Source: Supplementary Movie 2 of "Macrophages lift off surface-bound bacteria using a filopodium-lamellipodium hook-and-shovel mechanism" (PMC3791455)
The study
The authors film cultured mouse macrophages (J774A.1 line) on glass with E. coli already stuck to it, to study the mechanics of how macrophages deal with bacteria held on a surface. The bacteria carry type 1 fimbriae, whose tip adhesin FimH binds mannose. The glass is coated with fibronectin, for macrophage adhesion, and the mannose-bearing glycoprotein RNaseB, for bacterial adhesion.

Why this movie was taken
It is a live overview of several macrophages among adherent bacteria in a flow chamber; no inhibitor or antibody is mentioned for it. Single-panel DIC (transmitted light), no fluorescent marker; grey levels show optical relief, not a labelled molecule. The large bodies are macrophages and the small rods are E. coli. Medium flows at 0.1 ml/min towards the top of the frame (printed arrow). Scale bar 20 µm. 500 frames; the printed mm:ss clock starts near 00:00 (last digit hard to read) and ends at 55:19, about 6.6 s per frame on average.

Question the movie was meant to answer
How do the macrophages and their edges behave around surface-bound bacteria over time, and does this depend on flow direction?

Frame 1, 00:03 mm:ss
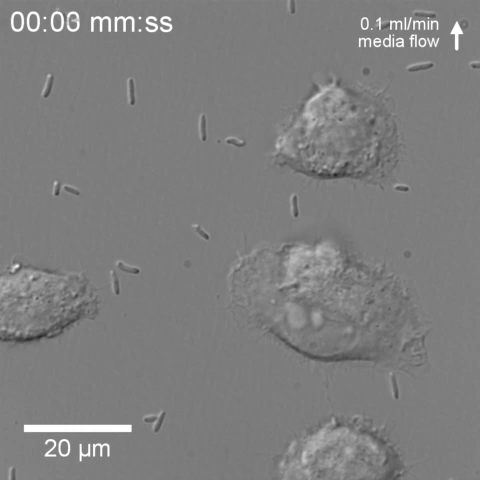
These J774A.1 macrophages are about to forage among prey that is glued down. Each E. coli holds the glass through FimH at its fimbrial tips, bound to the mannose of RNaseB, while the macrophages grip the fibronectin, probably through integrins. In macrophages generally, actin polymerization pushes out filopodia and thin lamellipodia that probe the surroundings, and a caught particle is drawn in and wrapped by a phagocytic cup. Here the cell must also break or peel many FimH-mannose bonds, so uptake becomes a contest of forces. FimH can also bind mannosylated proteins on the macrophage itself. Flow adds a directional cue, which might bias where cell edges advance.

At the start, four macrophages are attached and already active at their margins. Fine filopodia fringe them on upstream and downstream sides alike, so one frame shows no clear flow bias. The central cell is the most spread, with a thin lamella at one end and a ruffled edge at the other; the rounded bodies inside its smooth oval outline are probably nucleoli in its nucleus. The bacteria, about 2–5 µm long, lie singly or in pairs, mostly clear of the cells. Two sit just beyond macrophage margins, within plausible filopodial reach, but no capture is evident yet.

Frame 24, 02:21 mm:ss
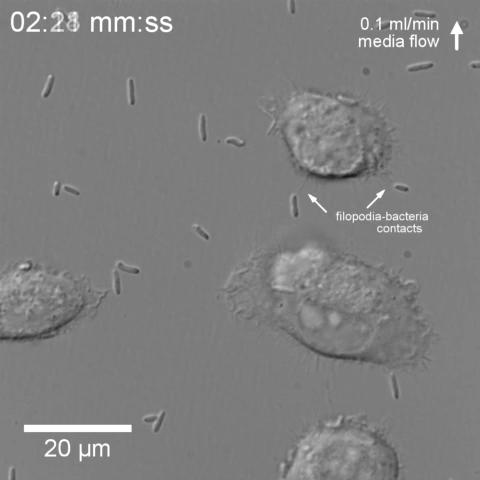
The upper macrophage has touched its first prey without yet moving it. Within about the first minute it withdrew its broad skirt and rounded up, probably through actomyosin contraction and loosened adhesion at the edge. It then began spreading again, with a small new protrusion on its side by 02:21. Fine filopodia persist through this rounding and span the gap to two bacteria on the upstream side, the labelled contacts. Some strands could be retraction fibres left by the withdrawing edge. Both bacteria stay put, so any pull is still too weak to break their FimH-mannose anchorage.

A third rod comes into view lying flat along this cell's downstream margin by about 02:10. No rod stood on the glass there before, so it was probably already on the cell, hidden against the taller body.

The left macrophage pushes a pointed, filopodia-tipped edge to within about 1–2 µm of the neighbouring bacterial pair, across the flow rather than along it. Filopodia still emerge all around the cells, so the upstream contacts may simply reflect where the prey lies.

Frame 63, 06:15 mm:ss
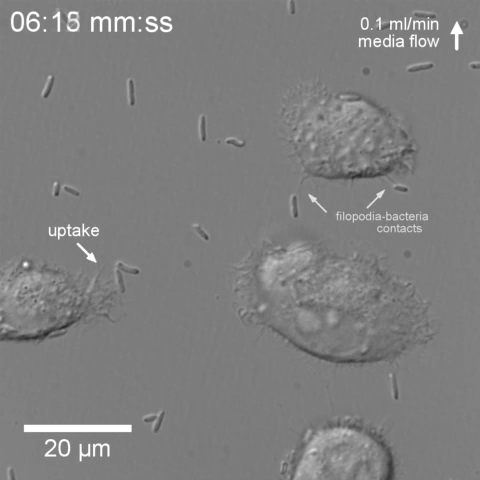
The left macrophage is moving from probing to engaging its prey, although the "uptake" label is ahead of the event: both bacteria are still outside. Its pointed edge gives way to a thin, filopodia-rich lamella that reaches the nearer rod by about 05:39. By 06:15 that rod's lower end has swung roughly 1 µm away from the cell while its upper end barely moves. The advancing edge probably nudged it, pivoting it on the remaining FimH bonds. This fits an anchor that yields locally before it fails.

The upper macrophage re-spreads, sending a broad, filopodia-fringed lamella downstream. On its upstream side, both contacts persist and the margin draws into corners at their bases, with a nearly straight edge between. That shape suggests tension along held strands, and the right contact briefly thickens into a tapered extension touching its bacterium around 05:39. Neither bacterium shifts appreciably, so anchorage still wins. Edge advance across and down the flow, too, argues against a simple upstream bias.

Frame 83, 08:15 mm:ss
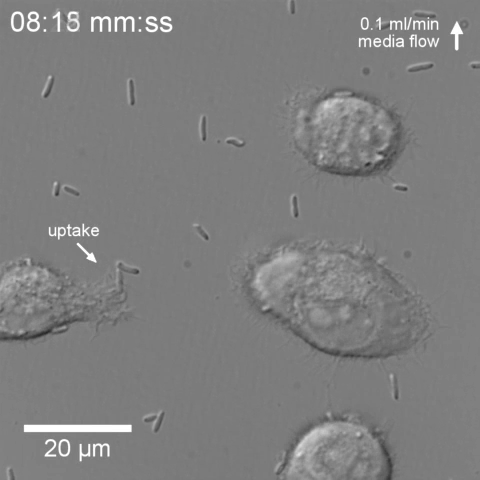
The left macrophage is now bringing its membrane over or around its prey. Its lamella advances about 3 µm across the flow, and filopodia reach past the nearer rod, whose lower part loses its crisp outline among them. Probably the actin-driven edge is creeping over the bacterium, or wedging beneath it where it could strain the FimH bonds; DIC alone cannot tell which. That rod is still in place, and its partner remains sharp and unmoved. This looks like early engulfment, not yet detachment or inward transport.

The upper macrophage does the opposite. It withdraws its downstream lamella and rounds up again, so its spreading cycles instead of progressing steadily. Before that, its right upstream corner comes to a point at the small bacterium around 07:15; a thin link still seems to persist there, while the left contact is no longer convincing. Neither bacterium is dislodged, so the retraction has pulled too weakly, or the tethers have slipped or broken first. The cell abandoning its downstream edge again argues against any fixed flow bias.

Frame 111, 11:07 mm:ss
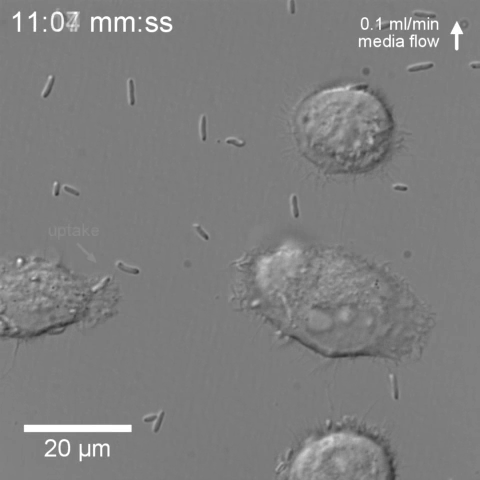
The left macrophage has won its first contest with an anchored bacterium. From about 08:30 the nearer rod tilts, its lower end swinging toward the cell while its upper end stays by its partner. By about 09:27 the upper end has also pulled more than 1 µm clear, so the whole rod is loose within a minute of the first tilt. It then drifts and turns inward, and by 11:07 it lies about 4 µm from its original site, over or within the lamella. This order suggests that anchorage failed progressively from one end, a peeling that loads few bonds at a time. That could matter because FimH–mannose bonds are catch bonds, which strengthen under tension [PMC4786642]. The lamella's tip withdraws about 2–3 µm as the rod moves inward, so retrograde actin flow and myosin contraction probably supply the pull. The partner has not moved, so the force acted locally. DIC cannot show whether a phagosome has closed.

The upper macrophage stays rounded, extending short-lived ruffles on its downstream and lateral sides. Its link to the small bacterium persists to about 10:37, then becomes hard to see; the prey holds. The successful capture ran mainly across the flow, again giving no sign of flow bias.

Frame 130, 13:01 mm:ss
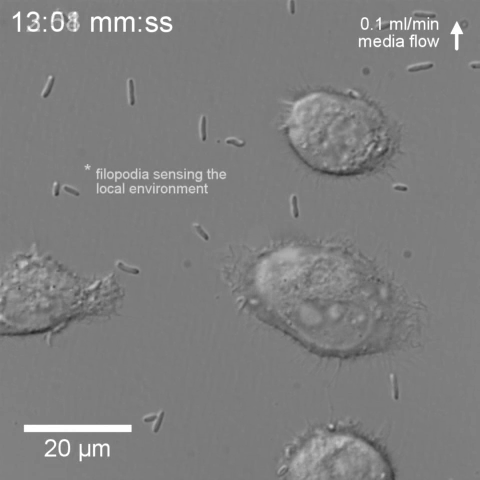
The left macrophage is processing its catch while still exploring. The freed rod stays in the lamella, perhaps 1 µm nearer the cell body by 13:01, and its outline is breaking up among the membrane folds. Probably the membrane is closing over it as actin flow carries it in, though DIC cannot show whether a phagosome has sealed. The lamella stays extended beyond it, with a filopodia-tipped corner that has turned toward the partner bacterium. That rod remains in place, so this is renewed probing rather than a second pull.

The central macrophage shifts its spreading to the opposite end. Its raised downstream shoulder flattens, a thin, filopodia-fringed veil advances about 2 µm nearest the left macrophage, and the far tip retreats by a similar amount. The upper cell becomes oval and raises a filopodial tuft on one flank, across the flow. Its neighbouring bacteria stay put.

These filopodia and veils extend without moving prey, consistent with the sensing label, and the largest changes run across the flow.

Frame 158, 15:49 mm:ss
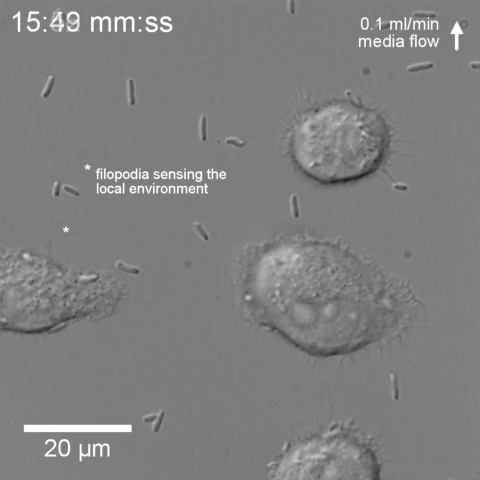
The left macrophage carries its catch inward while sampling new ground. The freed rod becomes crisp again and, late in the interval, swings nearly parallel to the cell's long axis, 1–2 µm nearer the body. That free rotation suggests few or no FimH bonds to the glass remain, and probably reflects retrograde actin flow. The returning outline means its blurring at 13:01 was not good evidence of membrane closure. The lamella broadens up to the still-anchored partner. At the asterisk, a very fine filopodium runs several micrometres downstream toward another bacterial pair, which stays put; flow may help align so slender a strand.

The upper macrophage extends a lateral finger and an upstream corner around 14:25–14:55, then withdraws both and rounds up, leaving radiating filopodia or retraction fibres. One strand again spans to the small upstream bacterium, so that link was re-formed or had merely been hard to see. The prey holds. Probing both with and against the flow still favours local exploration over flow bias.

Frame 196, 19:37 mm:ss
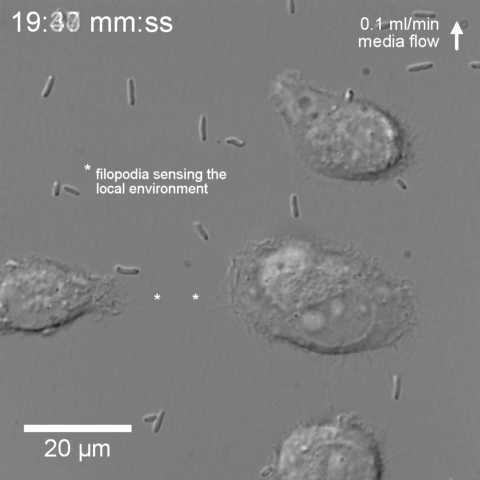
The upper macrophage turns from probing to polarized spreading, and its long-tethered prey begins to yield. Its tether to the small upstream bacterium persists to about 17:07; then a ruffled, filopodia-rich edge advances over the rod's near side. Between about 18:35 and 19:37 the rod's near end swings about 1.5 µm toward the cell, turning the rod by roughly 45° while its far end barely moves, probably pivoting on the remaining FimH bonds. The cell has meanwhile thrust a broad lobe obliquely downstream, beginning as a narrow extension with a knob-like tip. The rod carried on its downstream margin stands up and juts outward by about 17:00, held only at its base, so this one is still outside. Working both ends at once still argues against simple flow bias.

The left macrophage's edge narrows, and its freed rod fades after about 19:10, so it may be deeper or obscured; closure remains unproven. The partner rod's near end has also pivoted a little under 1 µm upstream by about 16:30, so its anchorage now gives locally. At the new asterisks, fine filopodia from the left and central macrophages extend across the flow toward each other; contact is uncertain.

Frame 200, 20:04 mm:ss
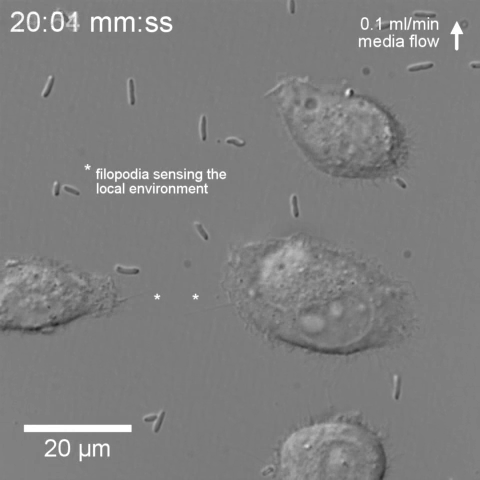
The upper macrophage pauses its downstream advance and remodels the lobe's tip. The broad, ruffled end draws back about 1 µm, and the round vacuole-like compartment inside shifts a similar distance toward the cell body. From about 19:53 one corner sharpens into a straight spike pointing mostly across the flow. Membrane probably collapsed around a filopodial actin bundle, though a strand pulled taut during retraction would look similar. The small upstream rod keeps its new tilt but moves no closer, so its remaining FimH bonds still hold.

The rod that has ridden on this cell's downstream margin since about 02:10 shortens to a compact bright spot. It was already standing away from the margin, so it is probably tilting toward the line of sight and being seen end-on; DIC gives no sign that it has been taken up.

The left macrophage gathers its frayed tip into a narrower point, its filopodium still aimed at the central cell's. The strands do not visibly join, and the partner rod stays put.

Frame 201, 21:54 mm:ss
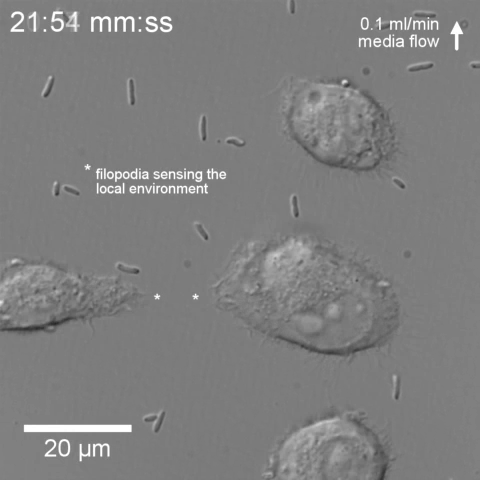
The left and central macrophages turn filopodial probing into edge advance toward each other, during nearly two minutes that the recording skips. The left cell fills the path of its earlier filopodium with a filopodia-fringed lamella, about 4 µm farther out. The central cell pushes a pointed, ruffled front roughly 2 µm toward it while its opposite end withdraws about 3 µm, as expected if actin drives the front and myosin retracts the rear. Both advance across the flow, and a gap remains. The partner rod's near end swings about 0.5 µm downstream, perhaps nudged by the passing lamella; its anchorage holds.

The upper macrophage abandons its downstream lobe and rounds up, leaving a faint strand where the spike stood, probably a retraction fibre. Its upstream margin backs off about 1 µm, but the small rod barely moves, so the retraction does not break its anchorage. The compact bright spot shifts about 2 µm downstream with the bulging margin, as expected of a bacterium carried on the cell and no longer tied to the glass; uptake remains unproven.

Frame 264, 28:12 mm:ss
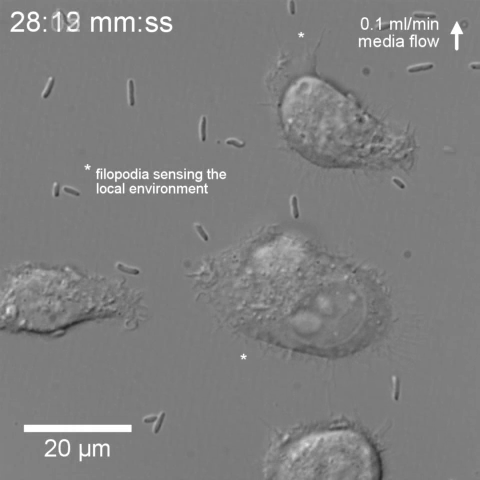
The upper macrophage runs through another spreading cycle, this time at two ends. A downstream finger appears by 22:54; by about 25:00 it is a ruffled lobe, matched by a lamella across the flow. This suggests two actin-driven fronts competing for one cell. By 28:12 the downstream lobe has thinned and the body has bulged up against its base, leaving a straight spike downstream at the asterisk, either filopodium or retraction fibre. At 22:54 a pointed corner also nearly reaches the small upstream rod, then withdraws without moving it. The riding bacterium stays a compact bright spot until about 27:00, then dims among the margin's folds.

The central macrophage keeps closing on the left cell: its frayed front gains about 5 µm while its rear retreats, leaving fine fibres. The left cell's edge mostly remodels in place, and its partner rod holds. From about 27:36 a rod-like streak shows at this cell's downstream shoulder, close to where its first catch faded. It may be that rod returning to view, which would mean that fading was not disappearance into the cell. Other fine central-cell filopodia point upstream near the lower asterisk, so probing runs both with and against the flow.

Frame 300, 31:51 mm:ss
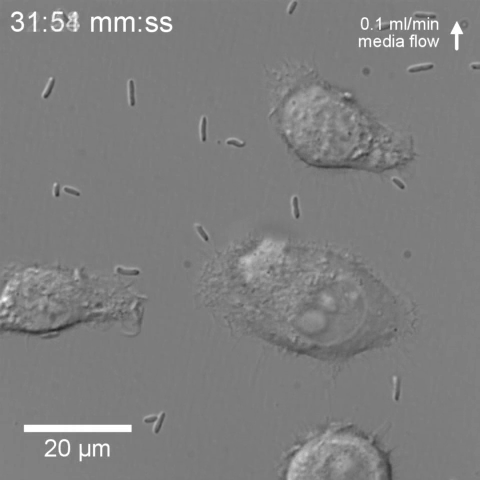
The left macrophage is straining its partner rod's anchorage again. Between about 30:15 and 31:00 the end nearer the cell body swings about 0.6 µm upstream toward the cell's margin, while the far end barely moves. A filopodial pull on partly released FimH bonds would explain this, but a rod downstream of the upper macrophage also tilts by 30:00 with no visible contact, so pivoting alone does not prove traction. This cell's tip narrows and folds into a thin ruffle without gaining ground. At its downstream shoulder a short rod stands up distinctly by about 31:36, probably the first catch, so that bacterium is more likely on or just under the surface than deep inside.

The central macrophage stops closing on it: the pointed front becomes a broad, filopodia-fringed edge about 2 µm farther back, while the opposite end re-extends about 4 µm. Its polarity is evidently reversible. New filopodia approach the nearby downstream rod, which holds. A fine strand also seems to run upstream toward the lower macrophage, which spreads, then rounds up again.

The upper macrophage refills its downstream lobe, with a transient side ruffle, then partly withdraws; the small upstream rod stays put. Its riding bacterium is a bright spot at the margin again by about 30:40. Activity still shows no consistent flow bias.

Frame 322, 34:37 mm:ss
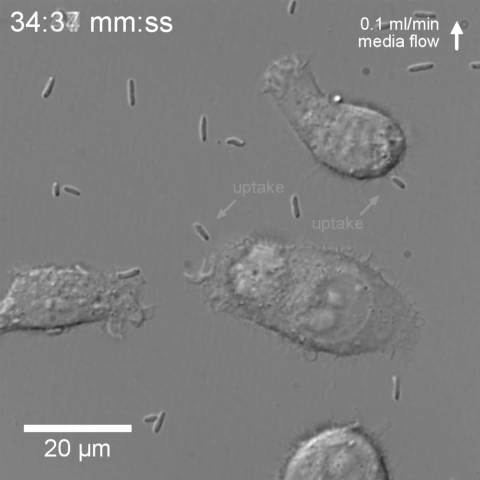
The upper macrophage moves its body up to its long-tethered prey, yet has not taken it up: the new "uptake" labels are ahead of the events. Its lateral lobe ruffles until about 33:20, then the body shifts several micrometres across and slightly against the flow, filling the lobe with a smooth, bulging margin. Actomyosin contraction probably drives this shift. The margin now lies beside the small upstream rod, probably linked by a short strand, but the rod holds. The downstream lobe stays out as a narrow arm with a ruffled tip. The riding bacterium remains a compact spot at the margin, which weakens the case for its uptake.

The central macrophage raises a hooked ruffle toward the left cell. Its labelled rod rocks by about 20° around 34:16 and swings back by 34:37, without clear contact, so its anchorage has begun to loosen.

The left macrophage's partner rod pivots again: between about 32:55 and 34:05 its near end swings about 1.4 µm upstream into the cell margin while its far end holds, as if peeling from one end. On the same cell's downstream shoulder, the rod that is probably its first catch stays visible at the surface. Work in several directions still argues against flow bias.

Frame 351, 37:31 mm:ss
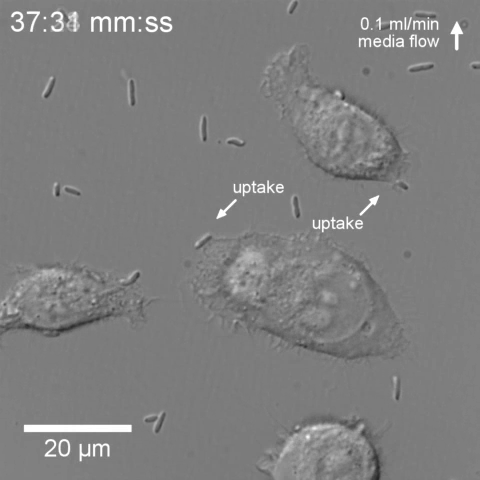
Three macrophages now strain anchored prey at once, and the central cell makes the clearest progress. Its hooked ruffle gives way to a broad lamella, while its rear withdraws about 3 µm. The labelled rod lying just downstream turns by about 90° in two steps, the first from about 34:50 to 35:50 and the second, after a pause of most of a minute, from about 36:40. Its far end swings about 4 µm against the flow until the rod lies against the cell margin. Drag would push that end the other way, so a filopodial or lamellar pull is the likelier cause, with the rod pivoting on FimH bonds, or a cell contact, near its other end. Broad contact with the lamella is clear only for the second step.

The upper macrophage extends a thin corner from about 36:30 and by 37:31 overlaps the near end of its long-tethered rod, which tilts slightly but stays in place. The left macrophage's partner rod tilts further from about 36:00, its near end inside the margin and in line with a straight ridge running into the cell, possibly membrane under tension.

All three rods remain visible at the edges, so this is partial detachment and early engagement, not proven uptake. Pulling against the flow shows that this flow does not prevent capture.

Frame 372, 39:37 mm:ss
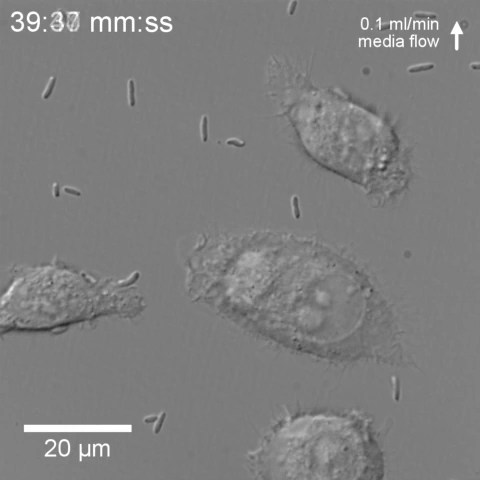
The upper macrophage finally overruns its long-tethered prey, a much faster phase after more than half an hour of contact. By about 37:55 a ruffle covers the small upstream rod, which loses its distinct outline; by 38:34 the corner is a rounded, granular bulge with a loop-like fold. It then flattens into a ruffled lamella reaching about 3–4 µm upstream, while the downstream arm thins to filopodia or retraction fibres. Actin assembly probably shifted toward the prey, making upstream engulfment likely, though phagosome closure cannot be seen.

The central macrophage's rod turns and blurs among membrane folds from about 38:34, as a thin edge spreads around it. It moves little inward, so wrapping seems to precede transport.

The left macrophage's partner rod stays sharp at the margin: partial detachment does not guarantee quick uptake. The upper cell's compact spot now looks elongated along its downstream margin, supporting a bacterium riding outside rather than internalized. Engulfing prey both upstream and downstream of cells argues against flow dictating direction.

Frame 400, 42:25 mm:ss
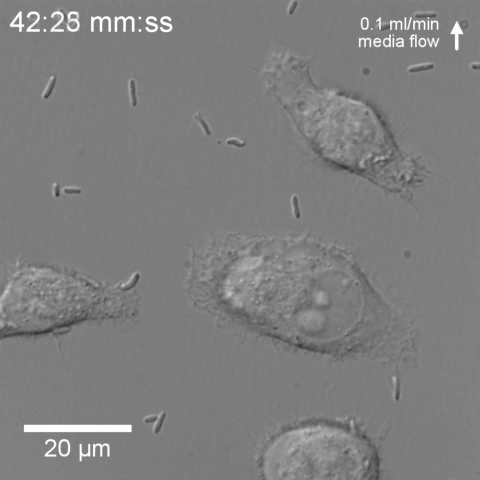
The upper macrophage, having overrun its upstream rod, returns to two-ended exploration. Its upstream lamella gains about 3–4 µm, mostly across the flow, while the wispy downstream arm refills, balls into a ruffled knob by 40:34, then flattens into a broad lobe. An angular ridge also rises on the body and smooths out by about 41:30, probably a transient dorsal ruffle or cortical tension. No distinct rod re-emerges, which fits engulfment without proving closure.

The central macrophage's captured rod is also no longer distinct, and its opposite end broadens. By 42:25 a thin strand appears to reach the rod on its upstream side, which holds. The left cell's edge recedes about 1 µm, yet its partner rod stays at the margin. The lower macrophage contracts into a smooth dome.

A rod far from any cell rotates roughly 25–30° by 42:25, so FimH anchorage can loosen spontaneously or under flow. Small pivots noted earlier are therefore weak evidence of cell traction; transport toward a cell is stronger.

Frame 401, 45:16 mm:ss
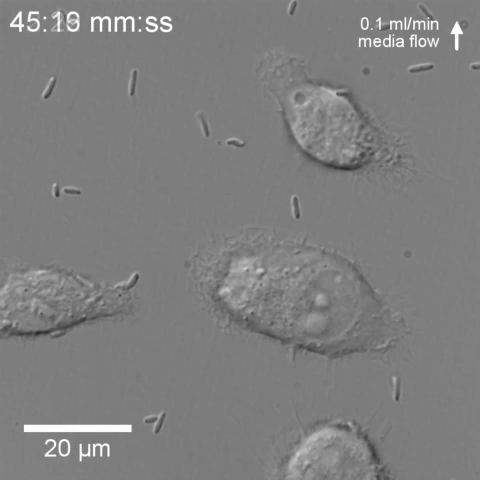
The upper macrophage switches from two-ended spreading to contraction. Its body rounds up, the downstream lobe thins to a faint veil, and the upstream lamella shrinks to a narrow tuft of radiating strands, filopodia or retraction fibres. Actomyosin contraction probably outpaces actin-driven protrusion at both ends. Its engulfed rod does not reappear as the lamella shrinks, which fits retention in the cell, though closure remains unproven. The former compact spot is now a distinct short rod on the downstream margin, strengthening the case that it rides outside.

The central macrophage's downstream edge becomes a thin, filopodia-rich veil, while its far end retreats about 2 µm and loses the strand toward the upstream rod, which holds. The left cell's edge narrows without taking its partner rod. The lower macrophage shifts across the flow, leaving fine fibres along its receding side.

Away from cells, one rod slips nearly 2 µm downstream and another rotates, so flow alone may loosen prey. Upstream transport therefore remains better evidence of cellular pulling.

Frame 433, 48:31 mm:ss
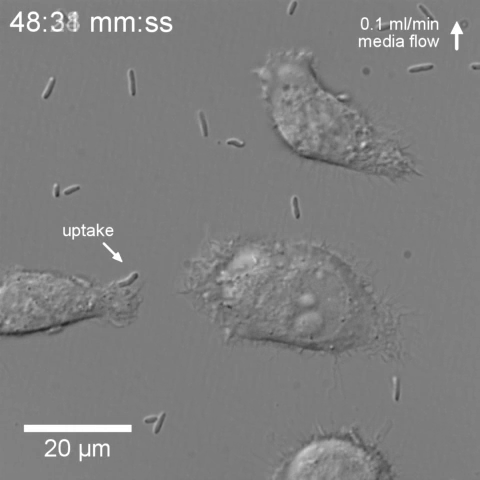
The left macrophage builds a new actin-rich front beside its partially detached prey. Its narrow end opens into a ruffled fan that spreads about 1 µm farther out, mostly across the flow, beneath or alongside the rod's near end. The rod stays sharp and barely moves, so "uptake" still marks engagement; the fan could enlarge adhesion to the prey before pulling or wrapping it.

The upper macrophage reverses its contraction. Its downstream veil forms a small knob by 46:22, then a hooked finger by 47:25; within another minute cytoplasm and the vacuole-like compartment fill a broad lobe. The opposite end stretches to a point, leaving a nearly straight margin, probably under tension. The short rod still rides outside.

The central cell's ruffled front and nucleoli shift 1–2 µm toward the left cell, while a filopodium points at the downstream rod around 46:55, then disappears without moving it. The lower cell withdraws upstream, leaving radiating filopodia or retraction fibres.

Away from cells, one rod swings reversibly: weakened FimH anchorage can permit wobble without release.

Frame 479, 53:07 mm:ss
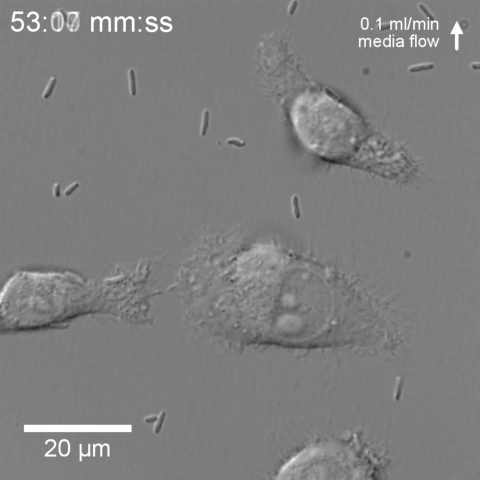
The left macrophage finally draws in its partner rod, after more than half an hour of partial detachment. Its fan spreads about 2–3 µm farther out. The rod stays steeply tilted until about 51:37; it then lies flatter against the fan by 52:16 and moves 2–3 µm toward the cell body by 53:07, across the flow. Once free, it travels within about a minute and a half. The last FimH bonds to the glass probably failed, letting retrograde actin flow carry it inward as the front advanced. It remains visible in the lamella, so closure is unproven. The probable first catch still lies along the cell's downstream shoulder, so rods can stay near the surface long after they leave the glass.

The central macrophage spreads its front 1–2 µm toward the left cell, and its nucleus follows by about 3 µm; the clear nuclear outline supports the nucleoli reading. Filopodia from the two cells now nearly meet, perhaps touch.

The upper macrophage flattens, then contracts its body into a dome from about 52:19, leaving thin lamellae at both ends. Its riding bacterium appears compact around 49:19–50:01, then a full rod along the margin, so the earlier shortening was probably tilting on end. Flow still does not dictate direction.

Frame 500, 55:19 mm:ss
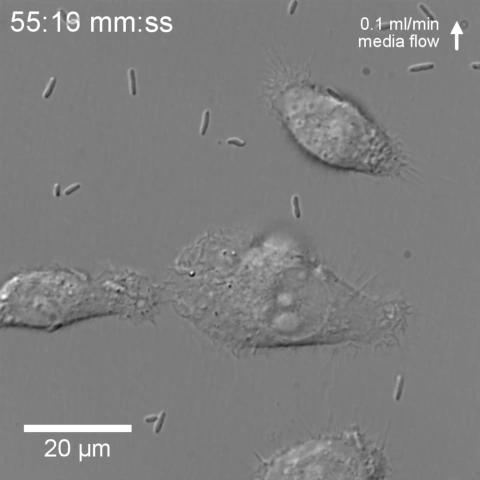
The left and central macrophages close much of the gap between them as the movie ends. From about 54:10 fine strands from both edges meet or nearly meet, and by 55:19 several span the remaining 3 µm or so between the two ruffled fronts; the fronts themselves have not joined, and DIC cannot show whether the strands adhere. The central cell spreads a rounded, ruffled lobe there, and small refractile spots appear inside it from about 54:30. They are possibly macropinosomes; the brightest could also be a bacterium seen end-on. Its opposite end narrows behind a straight, probably tensed margin.

The left cell's second rod tilts and blurs among ruffles, fitting early wrapping but not proven closure.

The upper macrophage pulls in its downstream lamella by about 8 µm, mostly after 54:09, leaving radiating filopodia or retraction fibres while its domed body re-flattens into an oval. Its bacterium still rides outside. The lower cell spreads about 3 µm across the flow.

Over the whole hour, edges advanced and withdrew in every direction, and capture seemed to follow local contact and FimH bond failure. Four cells without a no-flow comparison cannot exclude a weak flow effect.

